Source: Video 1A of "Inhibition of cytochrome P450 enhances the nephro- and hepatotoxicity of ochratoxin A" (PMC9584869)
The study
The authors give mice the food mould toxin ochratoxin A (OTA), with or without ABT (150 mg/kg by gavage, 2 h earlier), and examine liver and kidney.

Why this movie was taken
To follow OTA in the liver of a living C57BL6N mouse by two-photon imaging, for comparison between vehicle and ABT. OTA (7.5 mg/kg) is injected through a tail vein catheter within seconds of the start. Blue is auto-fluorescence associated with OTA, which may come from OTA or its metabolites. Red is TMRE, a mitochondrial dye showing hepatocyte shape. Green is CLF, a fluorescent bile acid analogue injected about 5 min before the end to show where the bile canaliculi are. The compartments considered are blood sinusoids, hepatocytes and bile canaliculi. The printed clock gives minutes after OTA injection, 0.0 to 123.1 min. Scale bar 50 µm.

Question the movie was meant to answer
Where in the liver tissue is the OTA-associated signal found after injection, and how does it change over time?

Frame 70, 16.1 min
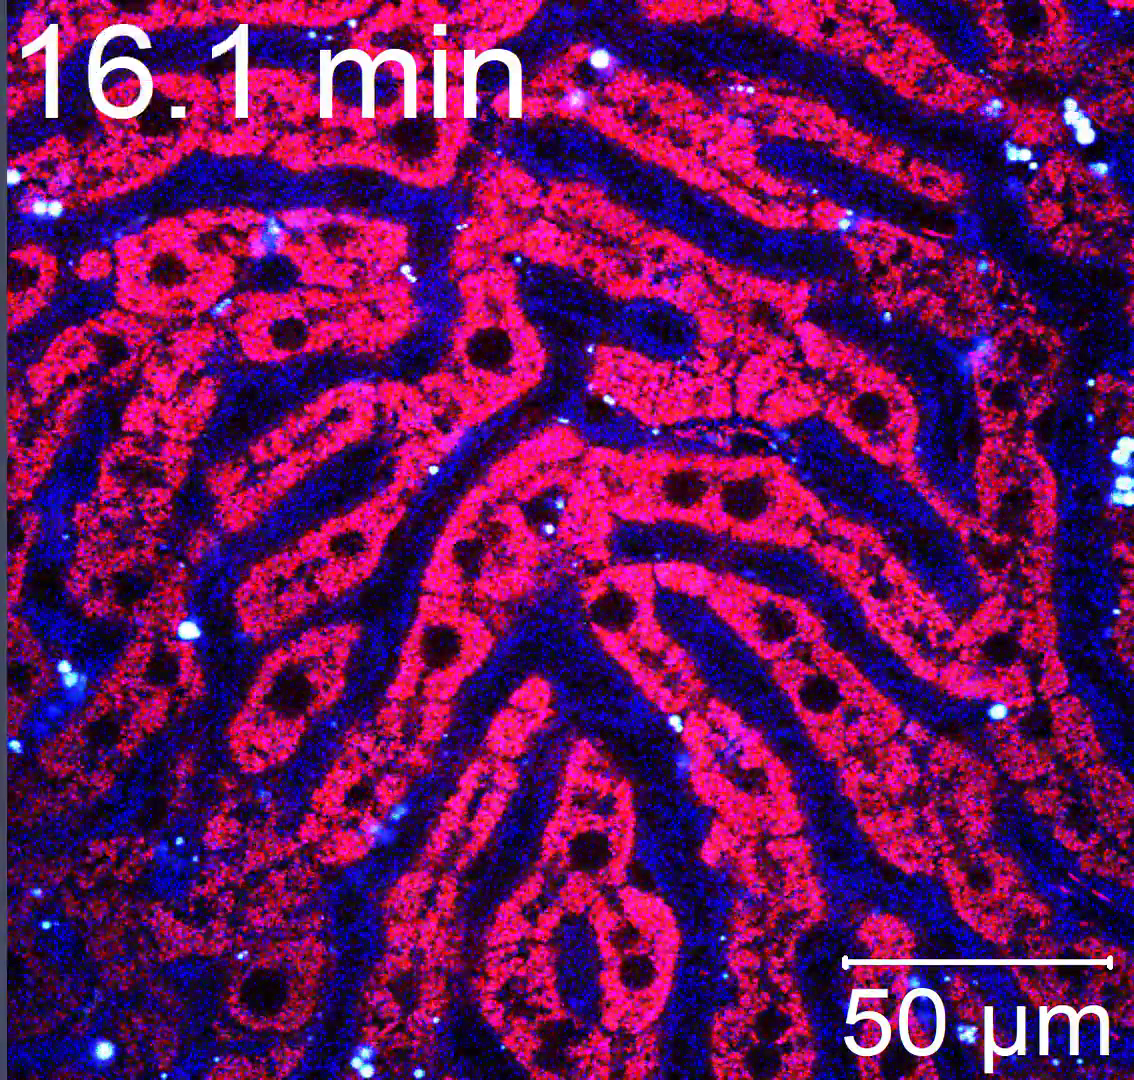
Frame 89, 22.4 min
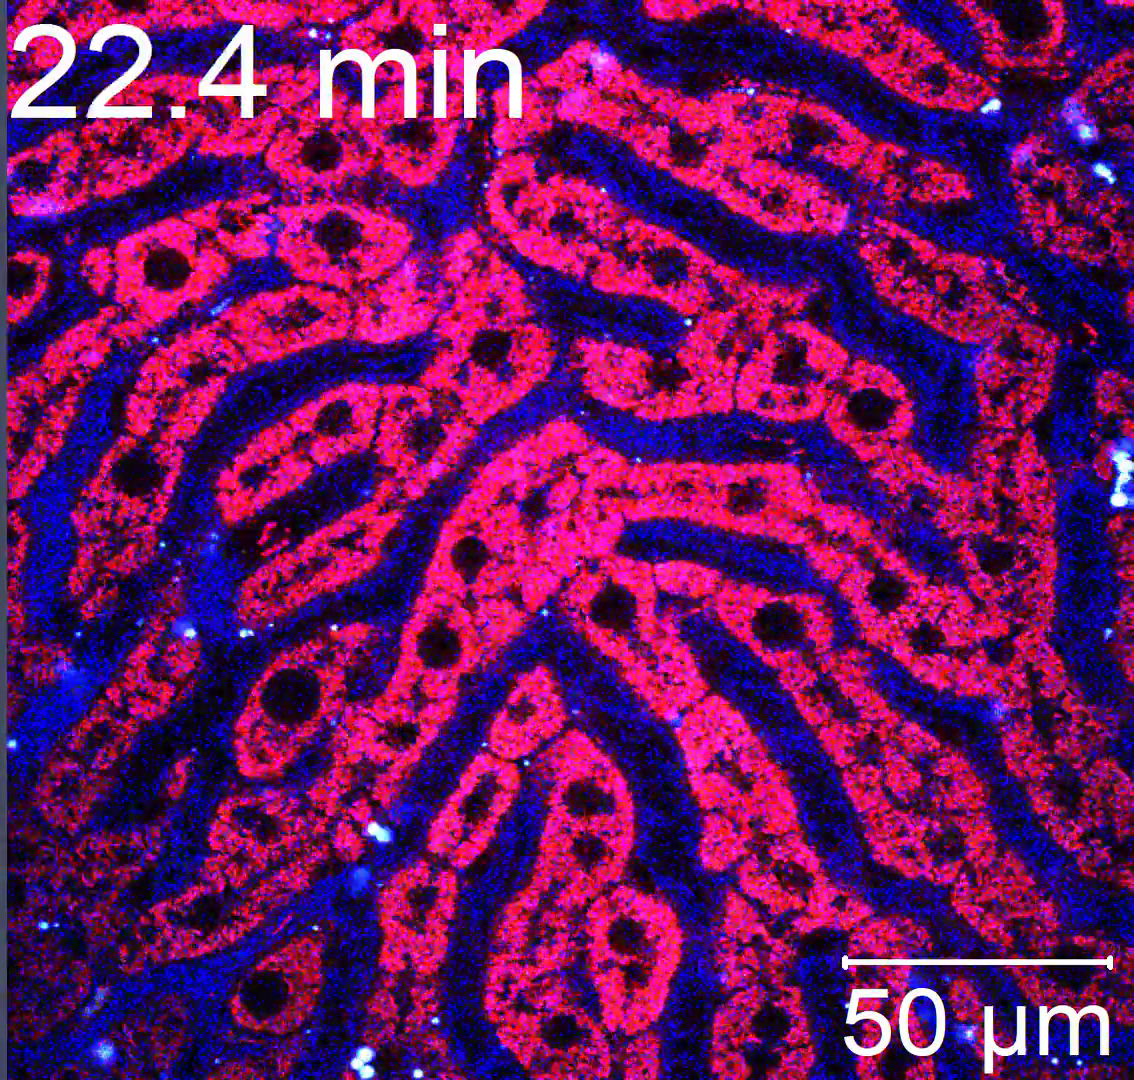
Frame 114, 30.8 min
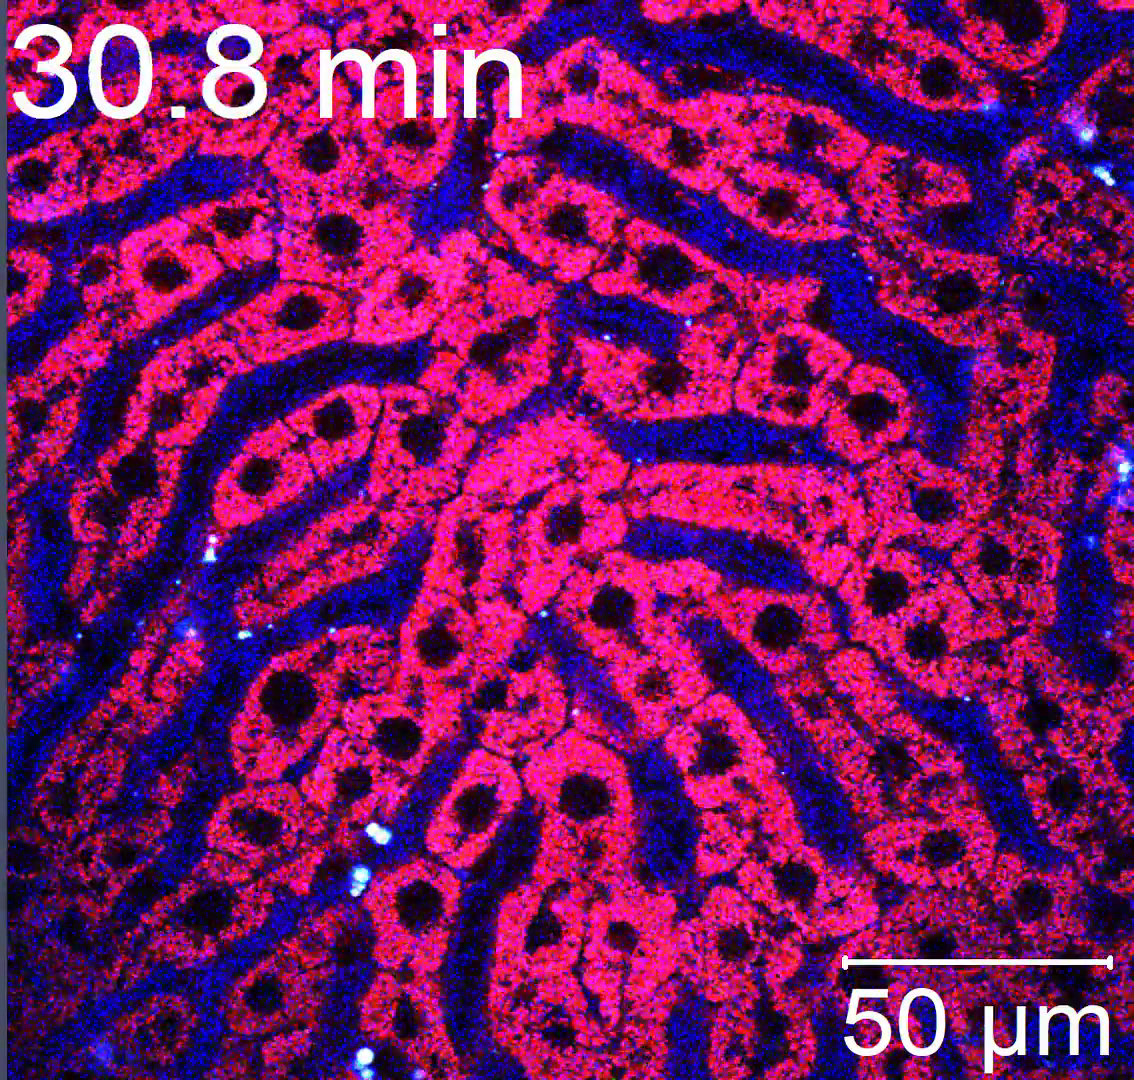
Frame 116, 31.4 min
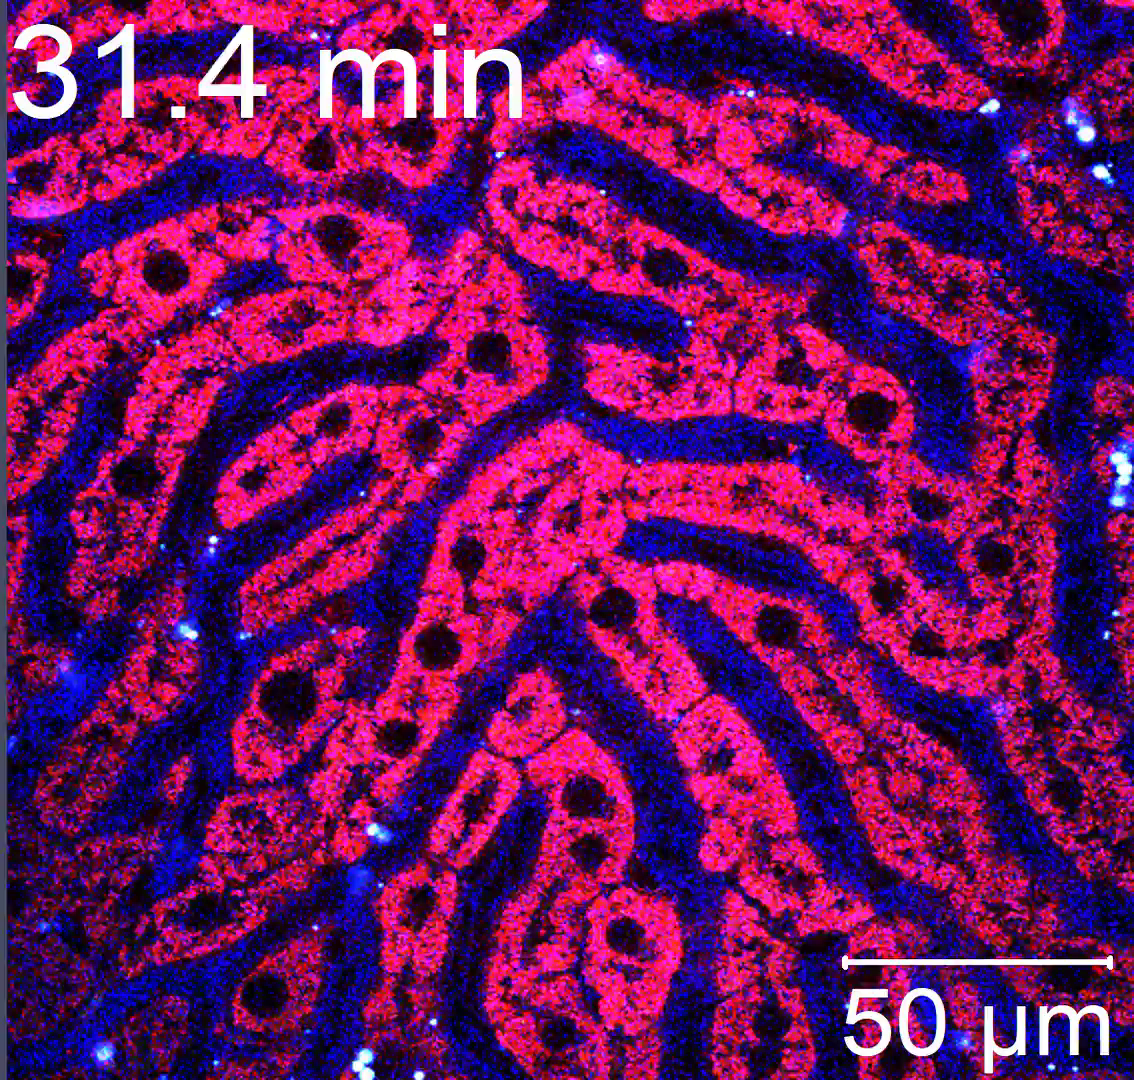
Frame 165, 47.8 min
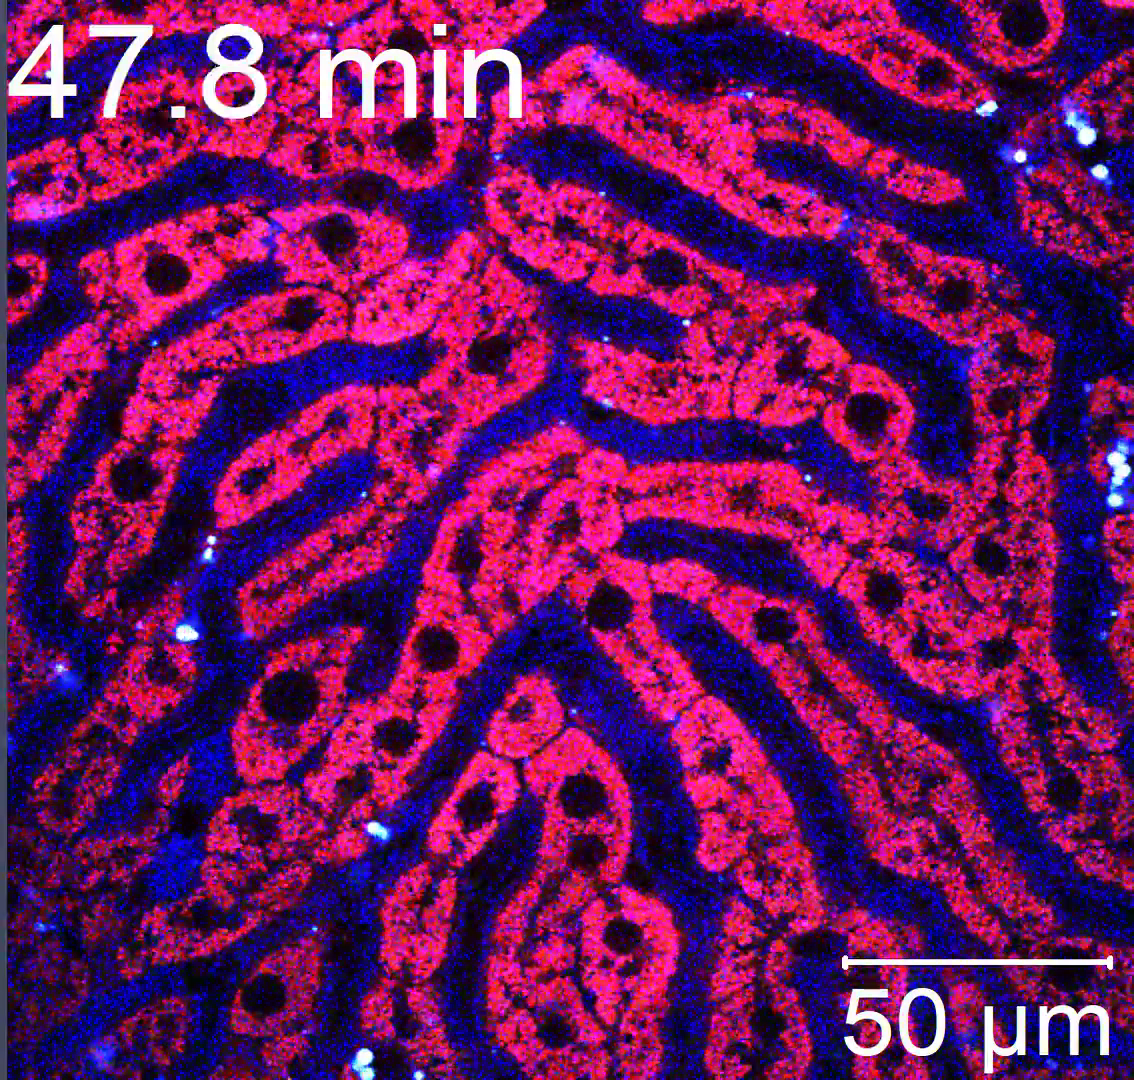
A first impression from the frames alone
Hepatocyte mitochondria brighten steadily in the CLF channel for two hours before CLF is given. Seen and recorded in the notes: the signal rises by about a third by 16 min, doubles by 90 min and more than doubles by 112 min, in the TMRE pattern and sparing blood and nuclei, while TMRE slips by about a tenth. The paired movie was noted not to show it. Inference: candidates are flavin oxidation from a changed mitochondrial redox state, a blue-shifted TMRE product formed by light or metabolism, or an OTA metabolite. If P450 activity is needed, this could be an unplanned readout of metabolism in the cells. One movie per condition cannot separate treatment from differences in dye loading or laser power.

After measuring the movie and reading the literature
Stained liver mitochondria slowly turn greener, cause unknown
In the one control mouse shown, dye-stained liver mitochondria steadily gained green fluorescence for two hours, while in the one mouse shown that had received a cytochrome P450 blocker they did not; slow conversion of the red dye by liver enzymes would fit but has not been tested.

What cannot be tested here comes first. There is no movie of TMRE without OTA, no spectrum, and only one mouse per condition. The cause is therefore inferred.

The observation itself is solid. Hepatocyte mitochondria in the control mouse gain green for two hours before CLF: 14.4 to 33.2 units between frames 22 and 384. At matched TMRE brightness all 36 of 36 field tiles roughly double or triple, against 0 of 36 reaching even 1.5-fold in the ABT mouse. Blood stays flat and nuclei stay low. The fine green pattern follows TMRE structure in the following frame. Blood green and blue jump equally in both movies when OTA arrives, so channel gains look comparable.

The timing points to the dye more than to the toxin. The control already carries a TMRE-linked green excess before OTA, which extrapolates back about 22 minutes; a sister paper injected TMRE about 10 minutes before recording. Light is not favoured: over the first 12 rapid scans green changed by -0.34, where a per-scan rise predicts at least +0.55, and a brief focal excursion finds other planes already on trend. A delayed light reaction would escape this test.

The rise is larger where TMRE is lower (rho -0.86). Since TMRE is brighter periportally, these areas may be pericentral and P450-rich; no vein is visible, and optics could also dim a rim.

Two results go against dye conversion. Red is lost mainly where green rises least: high-TMRE tiles lose 12.7% red and gain 14.5 green, while low-TMRE tiles lose none and gain 19.1. Some red loss is plain bleaching in the first scans. A TMRE-independent source such as flavin would also fit the low-TMRE pattern. Flavin is weakened, not excluded, by the lack of a reciprocal fall in blue. No green appears in the canaliculi before CLF, which gives no support to a secreted OTA product.

I commit to P450-dependent TMRE conversion at about 0.4, with flavin 0.18, an unrelated mouse or session difference 0.18, photoconversion 0.12 and an OTA metabolite 0.09.

The paper quantifies blue only and does not mention the change, although its own Fig. 7A control still shows it. The nearest opened paper reports rhodamine 123 modified in cultured brain cells, prevented by amiodarone and attributed partly to P450. The searches found no report of green conversion of TMRE in liver. New, if it repeats, is the two-hour green rise in living liver and its absence under ABT.

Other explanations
1. Flavin oxidation or another endogenous mitochondrial green source, about 0.18. For: right place and colour; fits the larger rise in low-TMRE tiles and the lack of matching red loss. Against: hepatocyte blue, which includes NAD(P)H but also OTA and red, does not fall reciprocally (102.8 at frame 22, 101.9 at 281, 97.9 at 384); near-linear rise with no step at OTA. Not excluded.
2. Mouse or session difference unrelated to ABT (dye dose or batch, anaesthesia, laser, filter), about 0.18. Against: blood signals match. Cannot be excluded at n = 1 v 1.
3. Light-made TMRE product (photoblueing), about 0.12. For: known for red dyes; early red loss with fast scanning. Against: over frames 1-12, about 2 s apart, green changed by -0.34 where a per-scan model predicts +0.55 to +0.74 and a per-time model +0.07; a focal excursion at frames 109-115 finds planes already on trend (residuals +0.07 to +0.37, scatter 0.18); the brightest tiles gain least; ABT movie had as many scans and no rise. A delayed light reaction would escape the first test, and the laser power of the two movies is not stated.
4. P450-made OTA metabolite, about 0.09. For: the measured rise falls after OTA. Against: TMRE-linked excess precedes OTA; no green excess in canaliculi before CLF.
5. Bleed-through, offset drift, focus, duplicate frames or CLF leak, about 0.03: against, see checks.

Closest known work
Nearest: PMC8745654 (opened, passages): rhodamine 123, a related dye, is modified within hours in cultured glioma cells and astrocytes, prevented by amiodarone and attributed partly to P450; TMRM/TMRE named as possibly affected. Same: cells change a mitochondrial rhodamine, blocked by an inhibitor. Differs: other dye, brain cells in culture, no red-to-green change in the passages read. Left as new: a two-hour green rise in the TMRE pattern in living liver, seen in one control and not in one ABT mouse.
PMC11543600 (opened, passages): light-driven photoblueing of red dyes; same colour direction, different cause.
PMC10902380 (opened, passages): TMRE brighter periportally in living mouse liver; basis of the zone inference; no green conversion in the passages read.
PMC9525345, PMC8166722 (opened, passages): same group's OTA plus TMRE imaging; the first gives TMRE about 10 min before recording and 780-820 nm excitation; no green rise mentioned in passages read.
PMC6951488, PMC10733979 (not opened; titles and openings): flavin/NADH two-photon imaging.

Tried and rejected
Clipped red hiding a TMRE rise: rejected at fixed red. Simple per-scan light model: not supported. Focus change: rise persists across frames 109-115. OTA bleed into green: real (blood 2.4 to 5) but complete within a minute and flat after. Biliary secretion of the green product: none seen before CLF. TMRE loss as evidence of conversion: tested tile by tile and came out against, so withdrawn. Unmatched ratio map is affected by clipping; matched maps used instead. A check returned nothing and was redone as a check.

